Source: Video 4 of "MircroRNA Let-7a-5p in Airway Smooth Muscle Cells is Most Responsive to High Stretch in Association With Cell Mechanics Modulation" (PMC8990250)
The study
The authors look for microRNAs in cultured human airway smooth muscle cells that respond to high cyclic stretch. They then transfect the cells with let-7a-5p mimics (to raise its level), inhibitors (to lower it) or scrambled control sequences, and measure cell shape, stiffness, traction force and migration.

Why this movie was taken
It appears to belong to the scratch-wound assay of horizontal migration. A confluent layer of transfected primary human cells was scratched with a sterile pipette tip, washed, and filmed live in a chamber with controlled CO2 and temperature. It is a single panel of transmitted-light images with no fluorescent marker; the cell-free band is the scratch. The file has 13 frames; the assay was followed for 24 h, but no clock is printed and the frame interval is not given. A 100 µm scale label is at bottom right. The file does not say which transfection (mimics, inhibitors or a scrambled control) is shown.

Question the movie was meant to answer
Do the cells at the edges of the scratch move into the gap under this treatment, and if so how, how far and how fast?

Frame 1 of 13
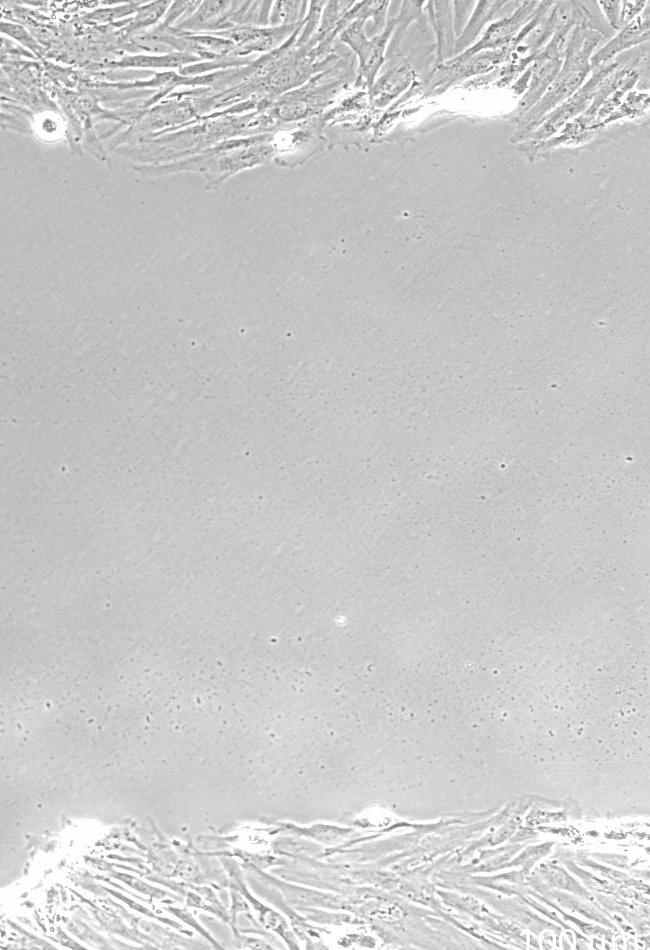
Primary human airway smooth muscle cells normally wrap the airways as a contractile layer; in culture they spread into a flat, crowded sheet of spindle cells locked together in parallel bundles. Each cell grips the substrate through focal adhesions tied to actin-myosin stress fibres. To crawl, it must polymerise actin into a protruding front, anchor that front, then pull its body forward and release its rear. Scratching removes neighbours from one side, and in other cultured sheets this loss of contact, along with signals from damaged cells, triggers polarisation into the free space. The experiment asks whether changing let-7a-5p, which the authors link to stiffness and traction, alters that response; which transfection these cells received is not stated.

At this moment the wound is fresh and unoccupied: two confluent banks face a bare strip several cell lengths wide, holding only small debris. Many marginal cells still lie along or oblique to the edge, keeping the sheet's former alignment rather than pointing into the gap. Very bright, thick patches at both margins are probably cells rounded up or peeled back by the tip. A few cells on one bank already show thin, ragged fringes, which could be early lamellipodia or torn remnants; later frames should distinguish them.

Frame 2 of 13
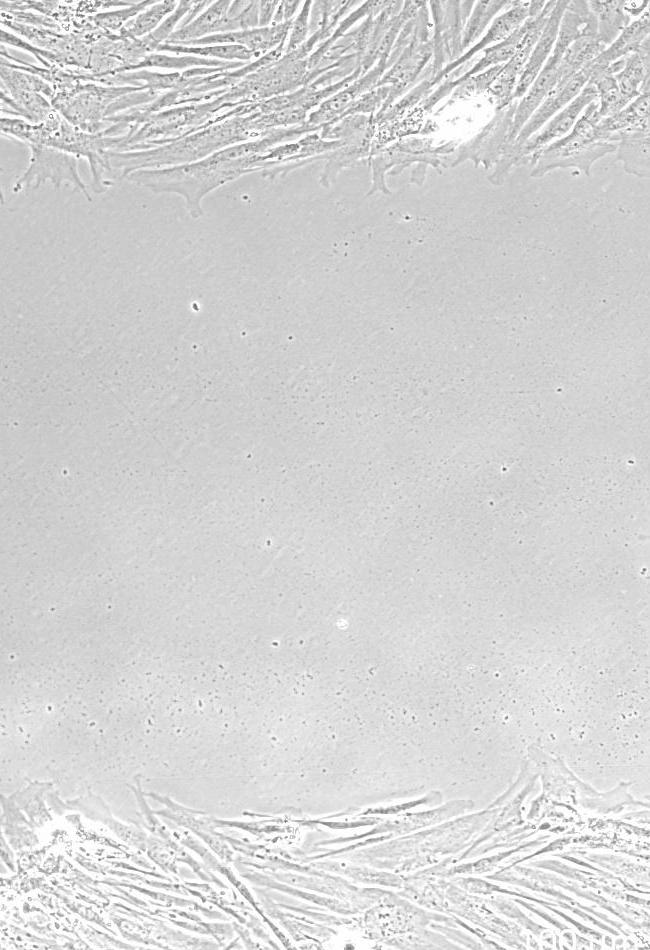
The marginal cells have begun the protrusive step of crawling: on both banks they push thin, flat lamellae into the free space, while most cell bodies behind them keep the sheet's old alignment. Specks on the bare substrate have barely shifted, so this is real advance. The fronts are ragged, with several narrow, splayed feet beside the thick clump on one bank and broader pointed fans elsewhere. That form suggests Arp2/3-driven actin growth, with the lamella held at a few adhesions and drawn concave between them. The spread of these fringes favours early lamellipodia over torn remnants.

The edge is also repairing itself. The thick patches have contracted or flattened, and lamellae now occupy margin they covered, so peeled cells are probably re-attaching. Rounded cells at the edges have disappeared as such, through either spreading or detachment. Along the middle of the opposite bank, spindle cells still lie parallel to the wound and have gained little ground, so polarisation is uneven.

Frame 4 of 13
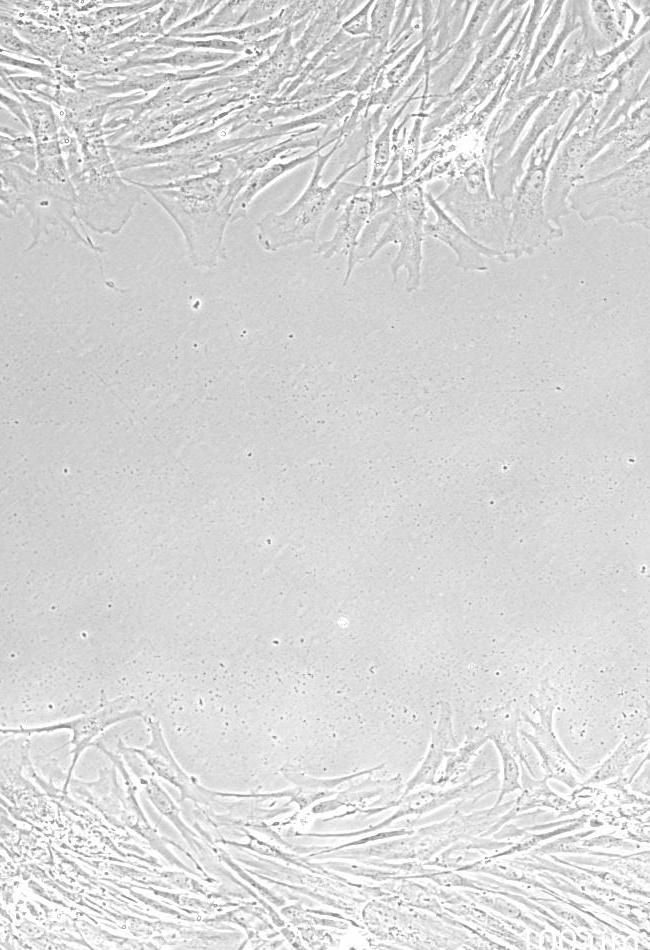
The marginal cells have gone from probing to crawling: bodies now follow their fronts past the old wound margin. On the bank with the thick clump, nuclei and granular cytoplasm sit where there were only thin feet, and many cells have turned to point into the gap, with broad fans ahead and narrow tails behind. This suggests new front adhesions are bearing load while myosin II hauls the body forward. The clump shrinks steadily as spread cells appear beneath and ahead of it, supporting the idea that peeled cells re-attach and join the front.

Bare spaces open between neighbouring leaders, so they advance as loosely linked individuals, as mesenchymal cells usually do, rather than as a sealed epithelial-like edge. The opposite bank advances mainly at its two ends: forked cells reach into the gap on one side, while a branched cell on the other stretches largely along the wound. The spindles between them still lag, probably held by their alignment and lateral contacts.

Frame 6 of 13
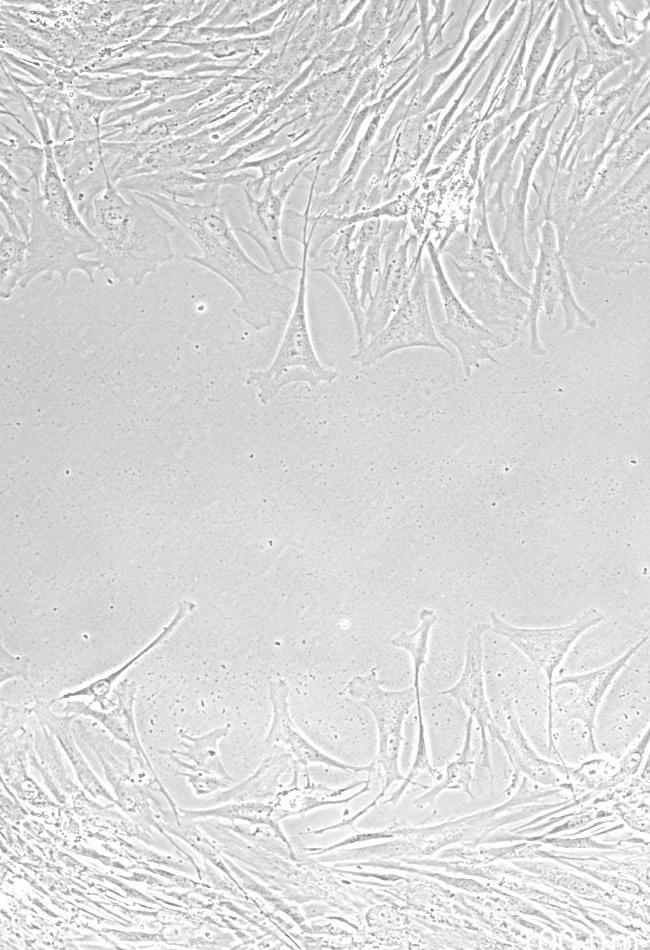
The cells are now completing the later half of the crawling cycle, and rear release looks like the slow step. On the clump bank, a leader's front and body have moved well past its neighbours while a long, taut tail still runs back into the sheet. Its concave edge between two anchored feet suggests myosin tension against few, strong adhesions. The foremost tips of the two banks are now roughly half as far apart.

The lagging spindles opposite are giving way too: several cells have turned toward the gap, with broad fronts and stalk-like tails, and some stand almost alone. The branched cell has lost its long arm along the wound and drawn its body into a compact, bright-edged mass behind one slender process, partly overlying a flatter spindle. It may have dropped its competing fronts for one polarity, or be partly rounding up.

The clump has lost its solid bright core, become granular and shifted toward the gap, probably dragged by the cells radiating from it.

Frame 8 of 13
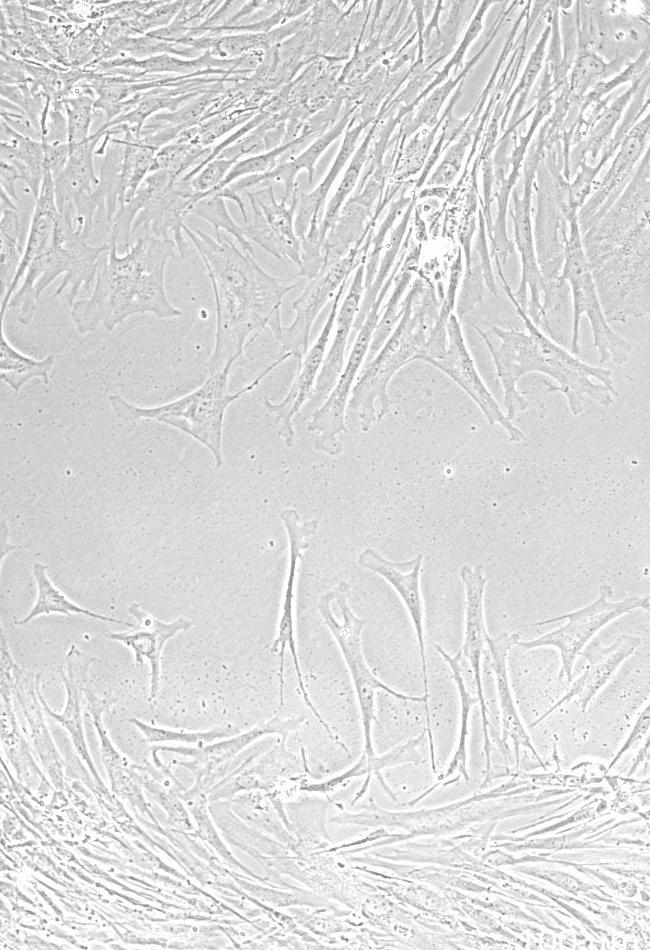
The cells are now splitting into two modes of migration: lone crawlers, and a stream of aligned followers. On the clump bank, the leader's long tail held while its body swung sideways, then largely withdrew, leaving a three-cornered cell with competing fronts. That probably reflects late release of strong rear adhesions, and losing the tail may have cost it its single polarity. Beside it, spindles radiating from the clump have lengthened in parallel and nearly caught up, probably guided by one another's flanks. The clump has compacted again around a solid core and moved farther into the gap, which fits being dragged.

Opposite, cells are breaking out of the sheet: two now stand apart, and a central cell has surged forward trailing two thin tails. The nearest opposing tips are just over a quarter as far apart as before, yet elsewhere the gap stays wide. The isolated pair emerged where the branched cell overlay a spindle, after a stage in which two bodies were joined by a narrow neck; whether the branched cell divided or overlapping cells pulled apart is unclear.

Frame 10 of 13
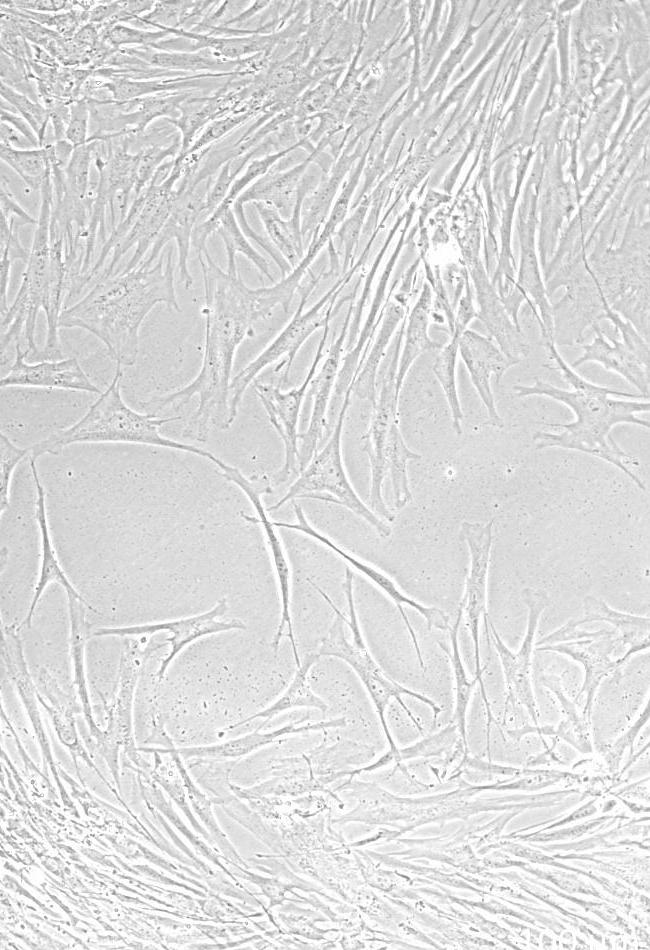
The two banks have made contact, and the gap is now being bridged by individual cells before the sheet closes. The three-cornered leader, no longer pointing straight ahead, has stretched along the wound, and its process meets or overlaps the front of the lone central crawler from the opposite bank, so the two cells together form one long arc. That crawler has shortened its tails and stands clear of its own sheet. Large bare pockets remain on either side.

Contact also seems to redirect cells. Another crawler was the first to touch, meeting the stream beside the clump tip to tip; it then swung oblique, its broad front narrowed and its other end spread. This resembles contact inhibition of locomotion: in neural crest cells, N-cadherin contact lowers protrusion and Rac1 activity at the contact and raises them at the free edge (PMC2913244). Tension could also have rotated it.

Advance is not one-way: the clump's long outer leg has withdrawn, leaving shorter feet, and the clump itself has barely moved. Of the isolated pair, one has lengthened across to the opposing cells, while its partner has turned along the wound.

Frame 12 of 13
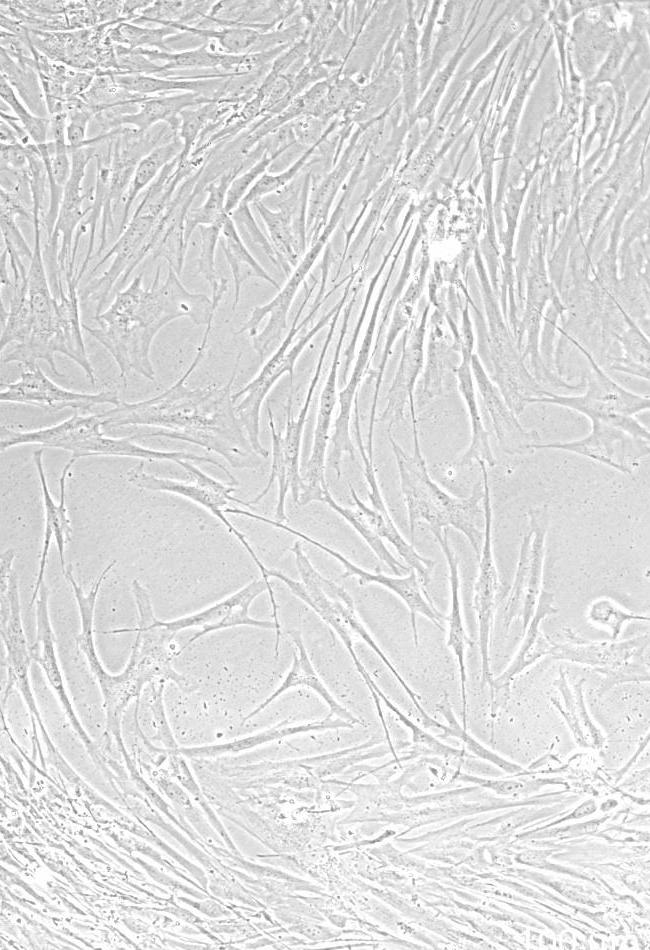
The banks are now meshing into a loose network, led by the stream beside the clump. Its spindles have lengthened farther into the gap, and their tips now overlap the crawler that had turned away from them and interleave with a narrow cell from the opposite bank. The clump has hardly moved, so the cells are elongating and sliding past it rather than hauling it. The gap narrows by overlapping processes, while large bare pockets remain where no leader arrived.

The central crawler has not stopped at contact. Its body has moved on toward the clump bank and swung along the leader's flank, while one long tail trails behind, crossed by the thin process of the crawler that turned away. Near the leader, several cells lie side by side along the wound, and on the opposite bank two crawlers have become parallel. Mutual contact is probably restoring the spindle alignment typical of smooth muscle, at some cost to forward speed.

Near the far margin, one cell has rounded up on a thin stalk, through either mitotic rounding or loss of adhesion.

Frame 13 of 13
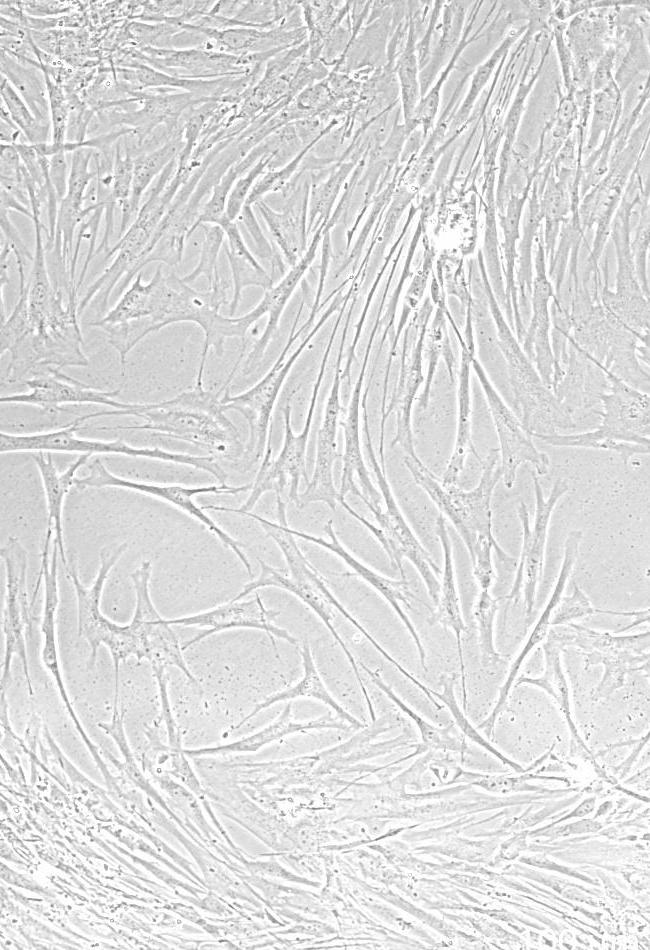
The cells end the movie having bridged the wound without sealing it: individuals interleave through its middle and cells cover nearly nine-tenths of the original gap, but bare pockets remain on either side. The stream's front cells spread broad feet among the crawlers.

The central crawler now glides along the wound beside the leader and has released its rear. Its tail is much shorter, and a thin strand lies where the tail's far end was, probably a piece torn off at adhesions that held; retraction fibres in other migrating cells also break and stay behind (PMC5674152). The crawler that had turned away has drawn back toward its long process, flank to flank with another spindle from its bank that has advanced. Contact does not stop these cells outright; parallel flanks probably let them slide.

One slender cell beside the stream has pulled in its long process and thickened, while spindles lying along the wound have straightened, suggesting tension between end adhesions. The clump stays nearly stationary as a rounded patch, probably a poorly spread aggregate.

The rounded cell is gone as such; a small flat fan sits near its place, consistent with re-spreading, though no daughter pair is evident. Without the treatment's identity, let-7a-5p's effect cannot be judged here.

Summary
Airway smooth muscle cells close a scratch by crawling: actin pushes out a front, adhesions anchor it, and myosin probably pulls the body forward until the rear releases. No clock is shown; if 13 evenly spaced frames span 24 h, they are about 2 h apart. By frame 2 (about 2 h) cells on both banks had extended lamellae, and by frame 4 (6 h) many had turned into the gap. Long tails at frame 6 (10 h) suggested that rear release was slow. By frame 8 (14 h) the clump bank advanced broadly, with an aligned stream in front, while the opposite bank shed lone crawlers ahead of a sheet edge that gained little. The nearest tips were then roughly a tenth of their starting distance apart. First contact came by frame 9 (16 h), between a lone crawler and the stream, and a second pair of cells had met by frame 10. By frames 12–13 (22–24 h) cells interleaved and some realigned side by side, leaving a loose network with bare pockets.

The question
Partly answered. Cells from both edges enter the gap, seen as protrusion and turning in frames 2–4, and as long-tailed or detached crawlers in frames 6–8. They touch by frame 9 and interleave by frame 13, without closing the wound. The two halves of the gap fill equally until frame 6 (about 45% covered), then the clump side pulls ahead (68% against 55% at frame 8, 94% against 82% at frame 13), while the opposite bank contributes mainly individuals. The three companion movies of the study, also 13 frames, end with about a quarter to a half of their starting open area, against about an eighth here, so this field closes furthest. None of the files names its transfection, and each is one field, so that difference cannot be assigned to let-7a-5p. Hours rest on an assumed interval, and micrometres per hour need a verified scale, since the 100 µm label shows no bar. Proliferation cannot be excluded as a contributor.

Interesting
1. Starting alignment may set migration mode. Spindles lying along the wound lagged in frame 4, then left singly by frame 8, while the other bank advanced more together. Low to moderate confidence, since damage and density may differ. Test: scratch aligned sheets parallel or perpendicular to the cells and track them.

2. The clump may organise the stream. Cells radiate from it, yet it barely moves from frame 8 to 13 while they lengthen past it. It could be an anchor, a source of signals, or just an obstacle. Low confidence. Test: remove or add clumps, sever attached cells by laser, and map traction.

3. Contact geometry may decide the outcome. One crawler met the stream tip to tip (frame 9) and repolarised away (frame 10), whereas the central crawler met the leader's process, swung along its flank and kept moving (frames 10–13). On flat substrates, head-to-head collisions show distinct contact inhibition while head-to-side contacts do not (PMC4761371). Low confidence from few encounters. Test: collide cells on micropatterned lines at set angles with a Rac activity sensor, with and without N-cadherin blockade.

